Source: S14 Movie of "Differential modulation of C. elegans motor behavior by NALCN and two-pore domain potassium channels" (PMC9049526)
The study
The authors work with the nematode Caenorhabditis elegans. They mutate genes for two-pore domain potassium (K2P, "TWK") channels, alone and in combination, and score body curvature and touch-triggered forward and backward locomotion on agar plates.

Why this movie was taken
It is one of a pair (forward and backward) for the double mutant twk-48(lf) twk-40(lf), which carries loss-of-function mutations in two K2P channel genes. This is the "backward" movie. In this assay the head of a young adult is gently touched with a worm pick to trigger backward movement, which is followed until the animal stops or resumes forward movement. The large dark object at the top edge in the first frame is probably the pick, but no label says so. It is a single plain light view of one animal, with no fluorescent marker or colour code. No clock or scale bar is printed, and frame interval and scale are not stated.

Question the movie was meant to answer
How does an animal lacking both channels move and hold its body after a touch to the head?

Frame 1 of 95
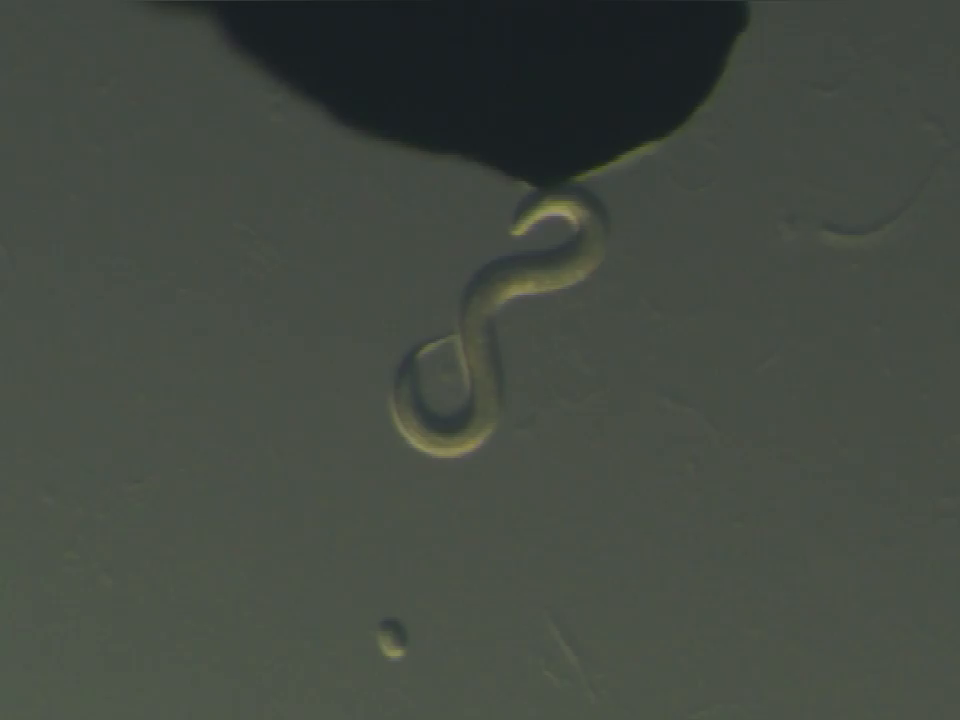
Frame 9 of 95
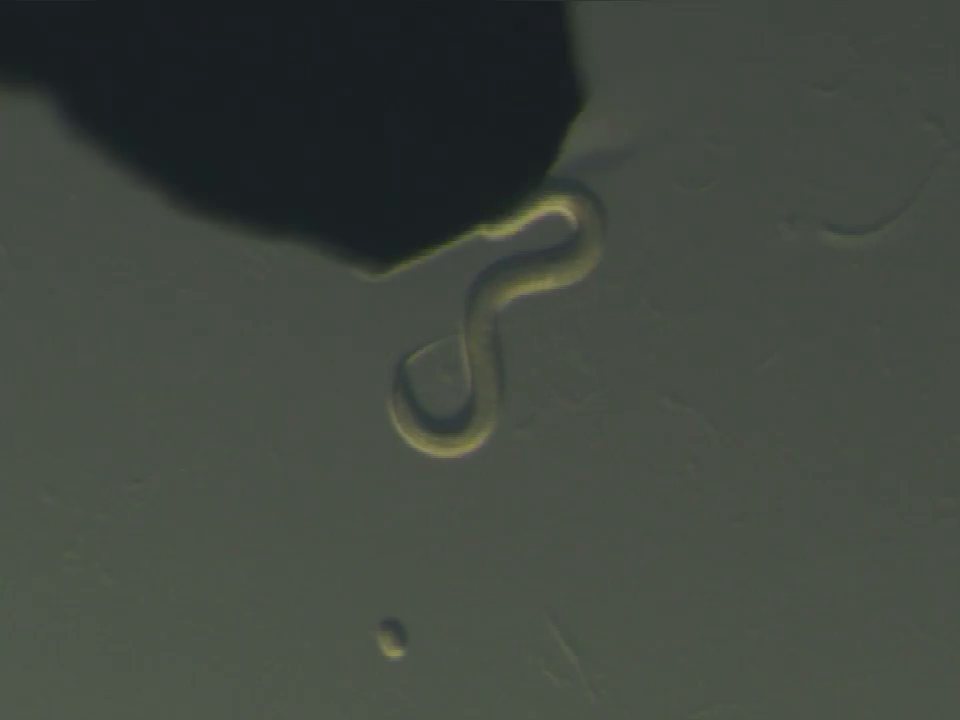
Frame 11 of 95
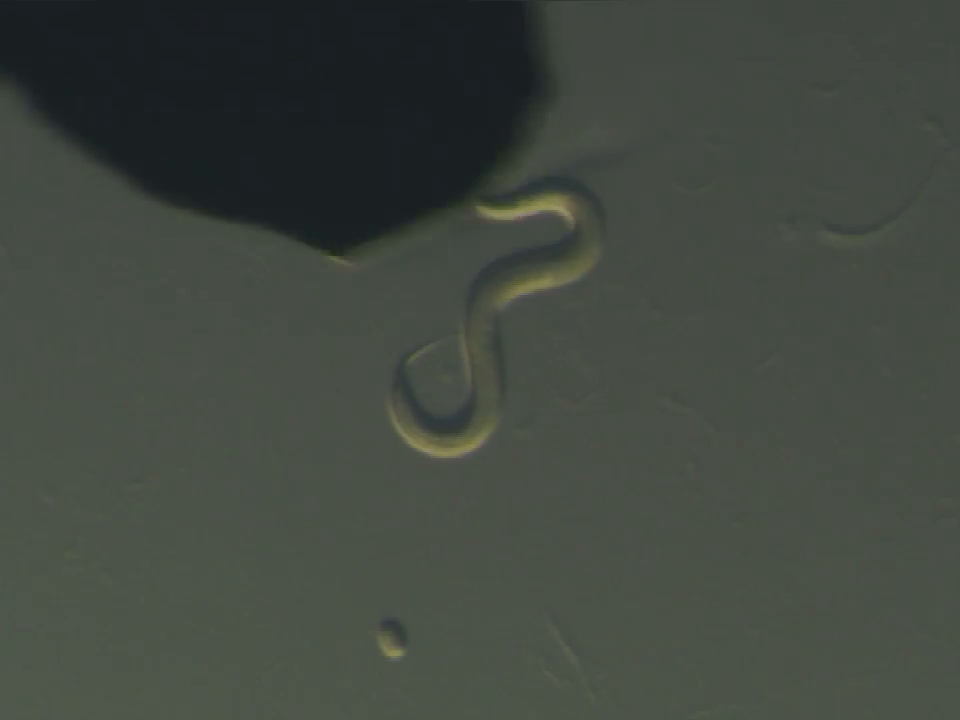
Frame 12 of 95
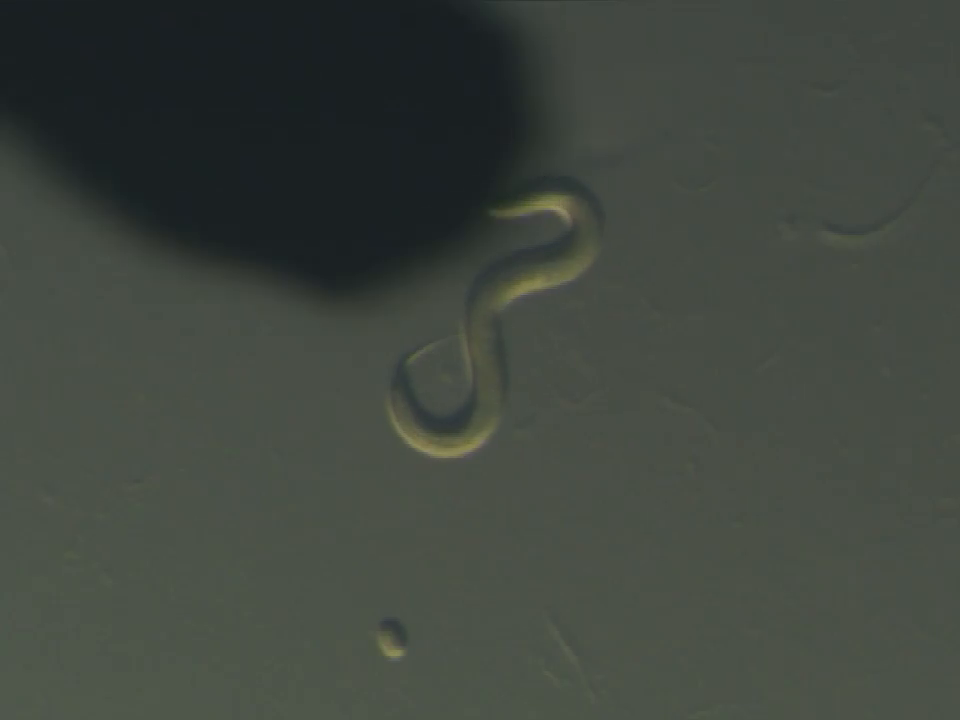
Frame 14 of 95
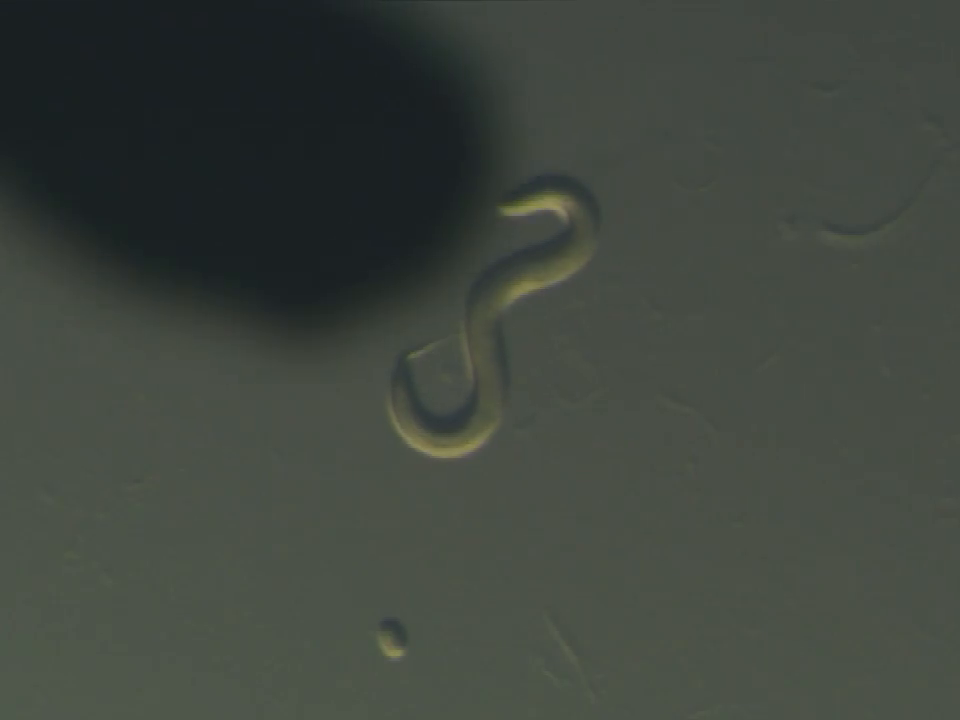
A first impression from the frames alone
The head adopts four alternating bends that match the bends already in the body plus the one new tail bend. Seen: at frame 1 the body holds three alternating bends, the head hook (side A), a shallower anterior bend (side B) and the mid-body loop (side A). The tail adds one B bend at frames 17-34. The head then shows A (frames 1-21), B (24-40), A (about 43-74) and B (77-93), in the same order. The number of bends falls from three at frame 34 to two at 46 and one by 82. Inference: the response may be one wave train running out through the head, with the tail supplying only one new bend. Wave spread would then be intact while rhythm generation is weak. This also gives the final head fold a simpler explanation than an added omega turn.

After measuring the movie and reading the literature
Tail of reversing mutant worm stops switching sides
In the one double-mutant reversal filmed, the bends already in the worm's body ran out through the head in order, while the tail made one new bend that kept winding the same way until the whole animal was a tail-first spiral.

What is missing comes first. There is one reversal of this genotype, no measured control (my automatic tracking of wild type failed twice), and no recording of neurons or muscle. What follows describes movement; its cause is untested.

A crawling worm reverses by starting bends at the tail and passing them to the head. The question is whether this double mutant, touched on the head, lets bends already in its body run out with little new rhythm behind them.

The observation holds in 1 of 1 animal. I traced the midline on 14 frames. The body starts with three bends, A-B-A, and the tail adds a B bend as the first head bend disappears. The head then takes sides A, B, A and B in order, and the count falls from three (to frame 40) to two (46-75) to one (82). The boundaries on either side of the mid-body loop move headward in near-straight lines, at 0.016 and 0.013 body lengths per frame. The loop keeps 213-257 degrees over frames 22-62.

Two measurements go against the simple version. The head's B bend grows from about 80 to 310 degrees between frames 22 and 34, so the head adds bend locally, perhaps like the head-curvature pulse of wild-type escape turns. And the new tail bend never ends: it winds one way from 71 to 619 degrees and becomes the coil. The tail is not weakly active; it fails to switch sides. The last 'head fold' is the head being laid onto this coil after straightening, so no omega turn is needed.

The one twk-40; unc-58 reversal repeats the one-way winding, 109 to 562 degrees, without the head curl. Wild type and the twk-40 single mutant keep alternating the tail, one movie each, by eye. The same double mutant moving forward leaves its tight loop. But the paper says such animals coil or make delta turns on tail touch too, so I do not claim that the defect is specific to reversal.

The source paper already reports the coiling and writes 'Coiler' where a backward bend count would be. It gives no bend-by-bend account in the passages read. A motor neurons generate backward rhythm, so failed alternation there is plausible, but this is inference. Trapping in the spiral or simple excess bending could contribute.

In sum, this is a modest refinement of a reported phenotype. Counting tail switches per reversal in many animals would decide it.

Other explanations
1. Mechanical trapping: the coil and its groove steer the body whatever the rhythm does. For: the coil stays closely wound and fixed in place. Against: the tail had turned about 290 deg by f40, before clear contact with itself; the S13 animal leaves a tight loop (forward only). Not tested directly. About 35% as a contributor.

2. A head-driven turn mixed into the reversal, such as an aborted omega turn. For: the four-fold head B growth at f22-34, not predicted by passive passage; a head-curvature pulse added to a body wave is published. Against: it relaxes by f40 and is not followed by forward movement; no such growth in S16. About 50% for f24-40, about 10% for the final fold.

3. Ordinary exaggerated bending, coiling being its extreme. For: the paper says twk-48(lf) and unc-58(lf) enhance the deep curvature of twk-40(lf), and it reports coils or delta turns on tail touch too, so the defect need not be specific to the backward rhythm. Against: the A loop stays at 213-257 deg while the last bend reaches 619. About 40%, overlapping with the best explanation.

4. Worm going forward, head in the coil. Against: the touched end trails, the coil grew from the thinner end, and the last free end is blunt. Under 5%.

5. Tracing or video artefact. Against: the bends and their order are plain by eye. Under 3%; individual angles may be off by tens of degrees (estimate, not measured).

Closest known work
Nearest: PMC9049526 (source, opened in passages, Table 1 and Fig 6): same animals and same coiling outcome. Left as new: only the order of bends, the one-way winding of the tail bend, and the local head curl, in one animal.
PMC5030097 (opened in passages): coiled shapes of wild-type worms are a body wave plus a head-curvature pulse; delta turns are named there. Same: the wave runs on through a coil. Differs: that coil is head-led and ends in forward movement; this one is tail-first and ends the reversal.
PMC5780044 (opened in passages): A motor neurons are local oscillators for backward movement; tail-led waves can reach the head; head and tail can uncouple. Differs: ablation, not potassium-channel loss, and no one-way tail spiral in the passages read.
PMC5638609 (passages): coiled posture in activated Gq mutants. PMC3102621 (passage): nothing on coiling found.
Abstract only: PMC8966088 (channels shaping the A-motor-neuron rhythm) and PMC7986531 (inhibition and backward undulation).

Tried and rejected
Automatic skeleton tracking of the wild-type reversal S3 failed twice: unstable lengths, then only 22 of 113 frames kept (no tail switches detected although they are plain by eye). Both outputs were discarded, so S3 and S4 alternation is by eye only and no measured control exists. S14 and S16 angles come from one hand tracing each; S16 traced length varies 571-643 px. Tail tip is uncertain at f1-17, where a thin groove lies beside it. Speeds were not compared between movies because frame intervals are unknown. A claim that the defect is specific to backward movement was dropped: S13 alone suggested it, but the paper's text speaks against it.

